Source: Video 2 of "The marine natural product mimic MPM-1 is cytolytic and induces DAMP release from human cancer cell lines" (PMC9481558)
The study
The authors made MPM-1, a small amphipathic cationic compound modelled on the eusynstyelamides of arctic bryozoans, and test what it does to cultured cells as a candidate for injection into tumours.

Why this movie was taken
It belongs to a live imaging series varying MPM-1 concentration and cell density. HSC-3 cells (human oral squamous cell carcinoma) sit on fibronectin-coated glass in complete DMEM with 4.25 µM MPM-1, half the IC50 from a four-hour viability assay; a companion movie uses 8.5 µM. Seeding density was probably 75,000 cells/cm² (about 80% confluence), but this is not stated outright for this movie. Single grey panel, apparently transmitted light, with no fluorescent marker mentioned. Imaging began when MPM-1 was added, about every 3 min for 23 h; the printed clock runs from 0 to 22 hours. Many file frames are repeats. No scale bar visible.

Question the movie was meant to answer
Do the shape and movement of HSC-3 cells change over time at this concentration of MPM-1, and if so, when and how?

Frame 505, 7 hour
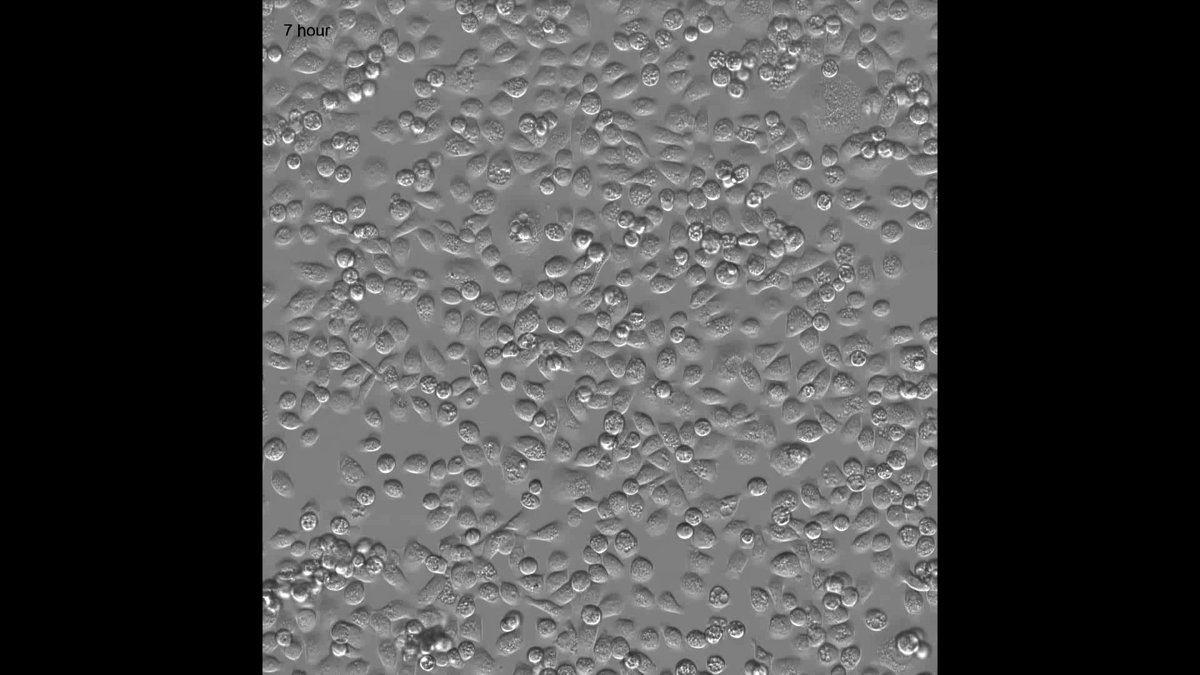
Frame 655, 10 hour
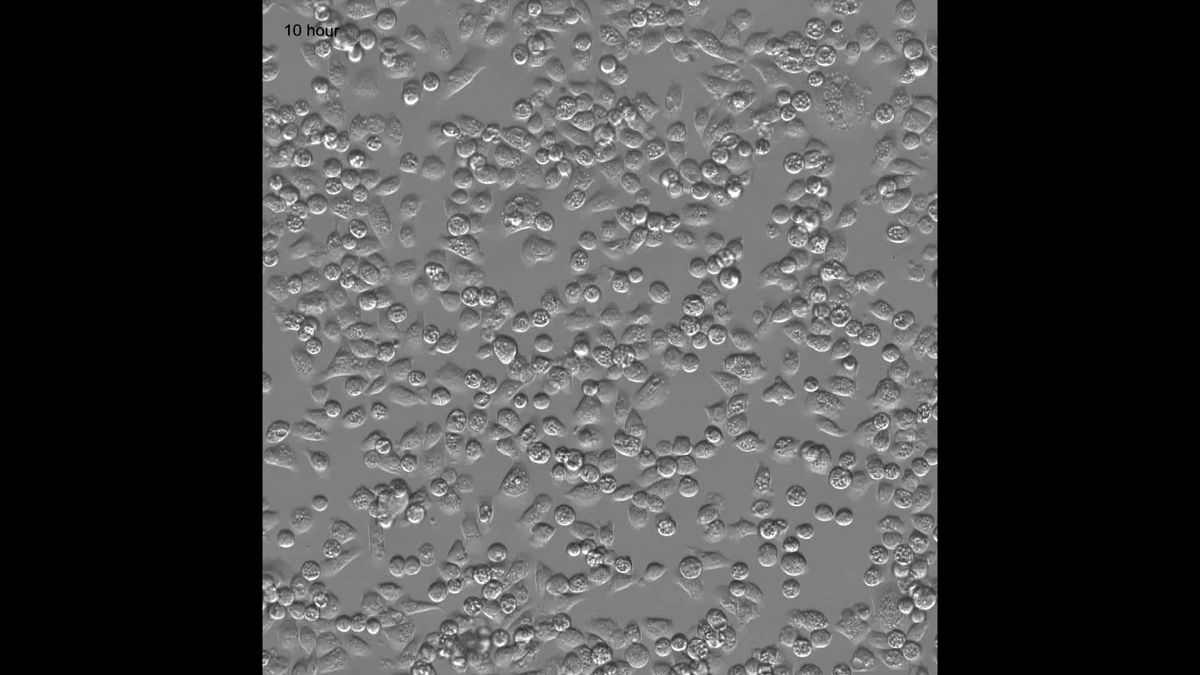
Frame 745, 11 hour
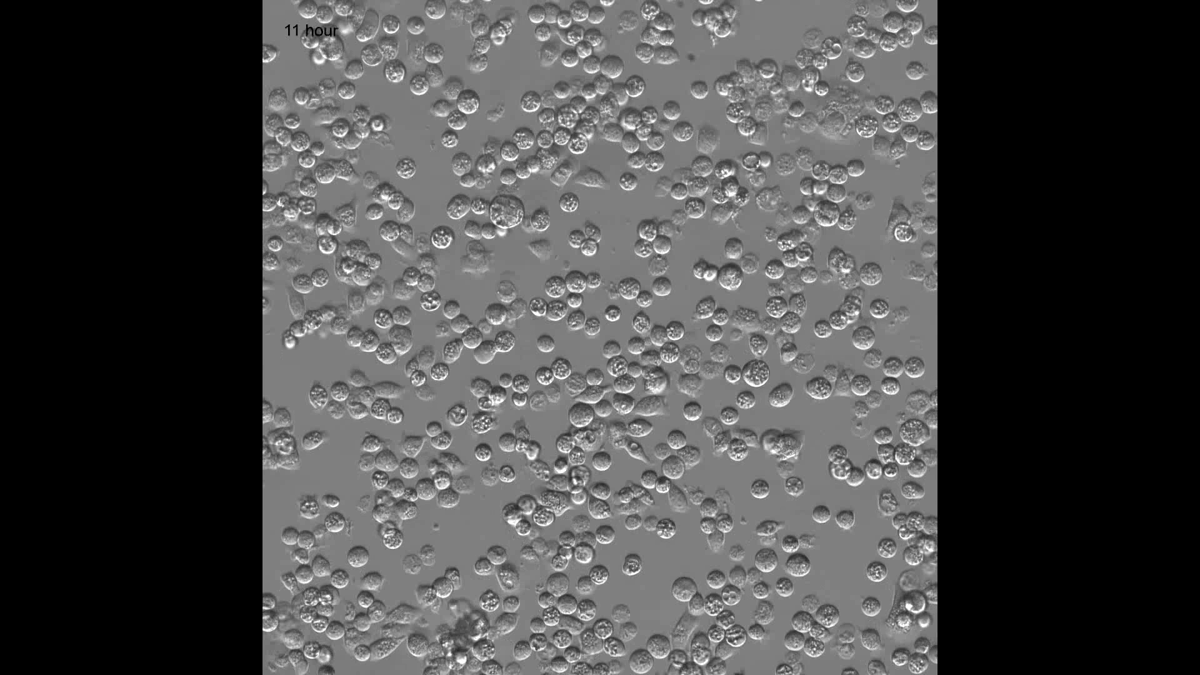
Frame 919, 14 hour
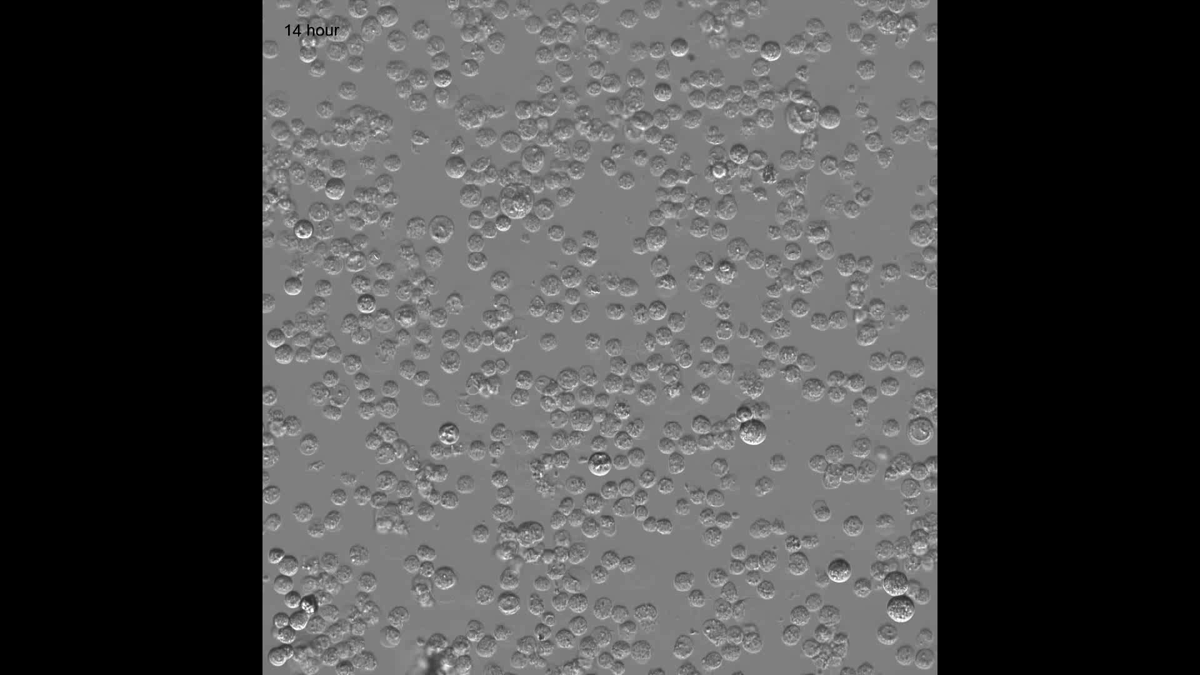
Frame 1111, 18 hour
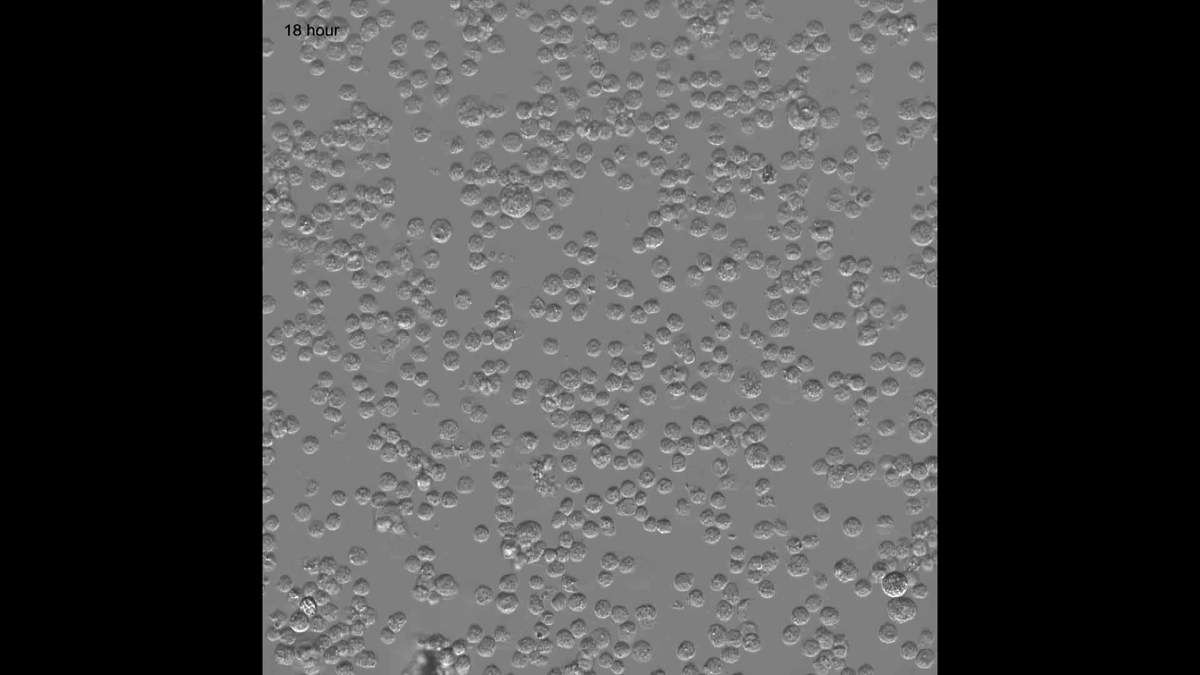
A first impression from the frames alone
Loss of adhesion precedes membrane failure by up to hours, as a separable step. Frames: by about 12 h almost all cells are round yet still refractile, and paling then occurs cell by cell. The rounded state therefore lasts as a distinct intermediate and is not merely the first minutes of lysis. Established knowledge: a direct membrane lysin usually permeabilises cells quickly, whereas ATP loss, calcium entry or integrin failure can round an intact cell. Inference: the order points to internal injury before plasma membrane rupture.

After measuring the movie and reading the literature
Poisoned cancer cells round up before fading
Most of the tracked cancer cells given MPM-1 drew in and became bright balls, stayed so for typically one to two hours, and then faded to pale ghosts, which probably but not provably marks failure of the outer membrane.

No dye marks the membrane in this movie, so fading as membrane failure, and a sealed round state, remain untested. What can be tested is the order and length of the visible stages.

At half the four-hour IC50 of MPM-1, most tracked HSC-3 cells retract into bright balls and later fade to pale granular ghosts. Among 24 strips of tracks with a clear step, none was plainly spread when it faded and about two were ambiguous. Among 28 without a clear step, about 17 still rounded first; one faded from a polygonal shape, about five were pale or debris from first sight, and the rest were brief or unreadable. So 'most', not 'every'.

In the 241 of 478 tracks with a clear step, relief held until the image before fading (0.93 of plateau) and was 0.02 in the next, about six minutes later. That abruptness belongs to the selected half: several other round cells lost contrast over roughly 30 to 90 minutes, which could mean an earlier slow leak. The bright state lasted a median of 1.1 to 2.0 h depending on threshold, with unfinished tracks censored. Faded and bright neighbours share frames, excluding focus and lighting. Automatic shape masks were contaminated by neighbours and showed neither rounding nor swelling, so roundness rests on the eye.

The 8.5 µM movie repeats the sequence in 433 of 566 tracks, fading at about 4 to 5 h instead of 13 h with a median dwell of 1.4 to 2.5 h. Similar medians hint that dose mainly sets the delay, but the tail is longer at 8.5 µM, there is one well per dose, and 17 µM stills are pale by 2 h.

The interpretation is partly supported. Mostly PI-negative cells at 2 and 4 h in 8.5 µM favour a sealed round stage, yet the same assay finds mostly PI-negative cells at 4 h in 17 µM, where imaging marks complete death at 2 h. Internal injury fits the paper's lysosomal swelling, but slow accumulation of a surface-active compound fits too. Slightly raised TMRE speaks against mitochondrial collapse. 'Loss of adhesion' should read 'retraction'.

The paper says cells rounded, stopped moving and later looked damaged, and Fig. 3 shows both states. Oncosis beginning with shape change before PI entry is known (PMC4372376). Only the measured per-cell interval is new. An impermeant dye in the same cells, plus washout, would decide.

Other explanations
(1) Focus or lighting change. Rejected (<2%): faded and bright neighbours share frames with about twofold different relief, and there is no global shift apart from the blank frame.
(2) Leak to ions or PI starts at rounding, and fading is later loss of macromolecules. Not excluded, about 30%. For: gradual contrast loss in some round cells, raised ATP at 2xIC50, surface vesicles in SEM. Against: PI-negative flow data, with its timing conflict. This would defeat 'internal injury before rupture'.
(3) A slowly accumulating membrane-active compound, with rounding as a sublytic membrane or cytoskeletal response and no organelle injury. Not excluded, about 35%; overlaps (2). For: death time depends on dose and cell density.
(4) Mitotic rounding as the main cause. Rejected (<3%): most of the field rounds, earlier at the higher dose; untreated stills do not.
(5) Apoptosis. Unlikely (<5%): no annexin V+/PI- population.

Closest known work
Nearest: PMC4372376 (opened, passages), which stages oncosis from Annexin-/PI- cells distinguishable only by morphology, through Annexin+/PI-, to double-positive. Same: shape change before PI entry. Differs: plumbagin and PC-3 cells, membrane state measured by dye, blebs rather than rounding stressed.
PMC9481558 (source, opened): population-level rounding then damage.
PMC10098121 (opened, passages): related MPMs on HSC-3; MPM-2:0 cells 'simply became round'; no rounding-to-lysis interval in the passages read.
PMC4755540 (LTX-401, opened, passages): vacuolisation and compromised lysosomes before lytic death; no rounded dwell in the passages read.
PMC10657445 (opened, passages): membrane permeabilisation follows metabolic death in several regulated necroses.
PMC3118192 (methuosis, abstract opening only).
Left as new: only the measured per-cell interval for MPM-1 in HSC-3.

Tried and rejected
DIC integration for cell height failed through streaking. First dipole sign picked gaps and was reversed. First S2 tracks stopped at blank frame 709 and were redone. First S1 strips were poorly centred, superseded by a check. Mask area and aspect ratio were not trusted: masks include neighbours; taken at face value they show no swelling at fading (area ratio 0.99 in S2, 0.97 in S1) and no rounding (aspect ratio about 1.3-1.4 throughout), so they do not support the reading. Loss of vacuole texture before fading was seen by eye only in some cells; average texture fell slightly before fading and more at it. No spatial wave in S2 (|rho| about 0.1 or less); weak left-right gradient in S1 (rho -0.28, p 5e-9); neighbours slightly more synchronous than shuffled, 0.61 vs 0.71 h and 0.40 vs 0.51 h.

